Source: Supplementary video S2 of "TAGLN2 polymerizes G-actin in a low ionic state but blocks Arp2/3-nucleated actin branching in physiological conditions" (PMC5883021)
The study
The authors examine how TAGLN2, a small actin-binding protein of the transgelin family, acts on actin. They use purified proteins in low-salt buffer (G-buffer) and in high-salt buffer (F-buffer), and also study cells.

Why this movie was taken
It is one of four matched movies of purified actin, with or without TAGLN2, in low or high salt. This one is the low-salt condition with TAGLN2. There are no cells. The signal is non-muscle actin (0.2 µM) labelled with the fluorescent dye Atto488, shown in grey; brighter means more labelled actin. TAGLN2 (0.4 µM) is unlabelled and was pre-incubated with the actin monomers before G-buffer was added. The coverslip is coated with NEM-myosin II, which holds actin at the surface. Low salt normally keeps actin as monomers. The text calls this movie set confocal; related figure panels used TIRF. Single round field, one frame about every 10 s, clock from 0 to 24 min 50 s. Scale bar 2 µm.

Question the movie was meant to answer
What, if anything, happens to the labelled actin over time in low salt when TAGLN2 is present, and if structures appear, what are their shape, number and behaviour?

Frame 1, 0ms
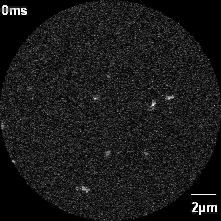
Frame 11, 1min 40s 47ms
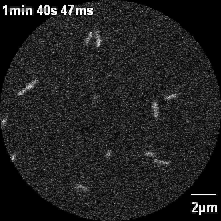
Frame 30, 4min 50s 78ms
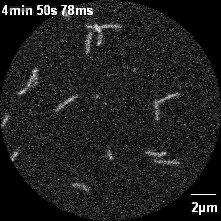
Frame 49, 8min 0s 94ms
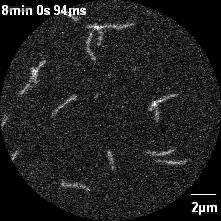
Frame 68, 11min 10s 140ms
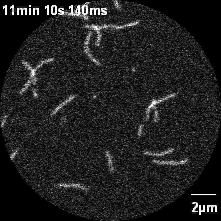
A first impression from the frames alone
Early filaments are too long to have grown after time zero. A filament of about 2.6-3 µm is on the surface by about 2 min 10 s, and the upper-left rod is over 1 µm by 40 s. Tethered filaments in this field lengthen at about 0.25 µm/min, so 2.6-3 µm would need more than 10 minutes. Inference: these filaments, or oligomers that joined end to end, probably already existed in the TAGLN2 pre-incubation mix. The movie would then mainly show capture and elongation of pre-made seeds in G-buffer. That would change which step TAGLN2 is said to promote in low salt.

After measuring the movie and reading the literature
Long early filaments landed from solution, already grown
Two of the three early actin filaments singled out in this low-salt movie did not grow where they are seen but arrived on the surface already about 2-2.5 µm long; filaments of about 2 µm also land in the high-salt movie without TAGLN2, and the protein mix had at least three minutes before filming, so this is weak evidence about TAGLN2 itself.

What cannot be tested comes first: no movie here omits the premix or records the mixing time, so where and when these filaments grew is inferred, and each condition is one field.

Actin filaments lengthen at their ends, so length sets a minimum age unless pieces join. The first reader thought three early filaments too long for the clock. For two of the three the pixels are clear. The upper horizontal filament is absent in frame 13 and complete in frame 14, about 2.5 µm long; the left-of-centre rod is absent in frame 28 and complete in frame 29, about 2 µm long. The third, the upper-left rod, fades into focus over several frames and says little about growth.

Three tracked tips advance at up to 0.33 µm/min over three minutes, 0.24 in the steadiest; two of them pause, and two short rods grow at only about 0.14-0.17. After blur correction the horizontal filament needs 7 to 10 minutes, but lands at 2.2. It did not grow where it is seen. Its brightness per length is somewhat above most neighbours (439 against 382-388, one at 236), so a bundle is unlikely, and joining of two filaments remains possible.

Does this change what TAGLN2 does? It is not shown to. The clock does not start at mixing: Methods give a 3-minute premix, then loading in buffer with methylcellulose. With premix and clock, the left-of-centre rod nearly fits; only one of the three filaments clearly exceeds the budget, by 2 to 4 minutes, which loading and focusing could supply.

The comparison with other movies cuts both ways. High-salt actin without TAGLN2 has 15 objects in its first frames and lands filaments of about 2 µm at 6:00 and 7:10, checked by eye, so landing itself does not need TAGLN2. In the first five minutes, arrivals of 1.8 µm or more number two in S2, none in S3, S4 and S6, one in S5 (S4-S6 by detector only). S2 is highest, but S4 and S6 also contain TAGLN2. Low-salt actin alone shows nothing until one short object by frame 90, consistent with TAGLN2 being needed in low salt.

The authors already treat TAGLN2-actin made in G-buffer as seeds. They do not, in what I read, say that filaments arrive pre-grown. One Fig. 3e panel carries the clock of the S3 frame where a filament has just landed, so field counts can include captured filaments.

Verdict: landing confirmed for two of three; growth off the surface well supported; premix as a special cause untested.

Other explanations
1. End-to-end annealing before landing. For: the horizontal filament has a slight central kink; annealing is established in vitro. Against: fairly even brightness; no joining seen; the one sudden lengthening inspected (frames 108-109, about 0.7 µm) is a blurred free end swinging flat. About 12%, not excluded. 2. Very fast growth on the surface. Against: one-frame arrival; fastest 3-min rate 0.33 µm/min. Under 2%. 3. Lateral drift or refocusing. Against: neighbours keep position and focus in frames 11-18 and 28-31. About 3% for the two steps; partial defocus does explain the upper-left rod. 4. F-actin left in the stock. Against: Atto488-actin was spun at 200,000 g and S1 shows none at first; one S1 field is weak evidence. About 5%. 5. Salt carried in with TAGLN2. Purified in 0.3 M NaCl then dialysed; final buffer not stated in what I read. Untested; it bears on why filaments form, not on whether they pre-exist.

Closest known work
Nearest: PMC5883021 (opened), the source: reports premix, seeds and absence of lag. What is left as new is only the landing of already-long filaments in S2 and S3 and its effect on counting. PMC8060441 (opened in part, review by the TAGLN2 authors): repeats the seed hypothesis and lists other proteins that polymerise G-actin in low salt; no landing analysis. PMC9252579 (opened in part): cites annealing as established in vitro; a lamellipodium model. PMC5075782 (opened in part): SAXS of salt-induced nucleation; no TAGLN2, no surface imaging. PMC3189754 (abstract only): theory of polymerisation with pre-formed seeds. Capture of solution-grown filaments is, to my knowledge, routine in methylcellulose assays; my searches returned no paper stating it as a result.

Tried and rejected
Late automated hits in crowded S3-S6 mix landings with swings and brightness changes; not used. The first detector fired on a brightness change near frame 64 and was replaced by a check. Upper-left rod threshold lengths were not used as growth. S3 landed-filament slope of 0.56 includes a pre-landing value; dropped. Frames 108-109 as annealing: rejected. Not run: by-eye check of S4-S6 arrivals; repeat fields (none exist).

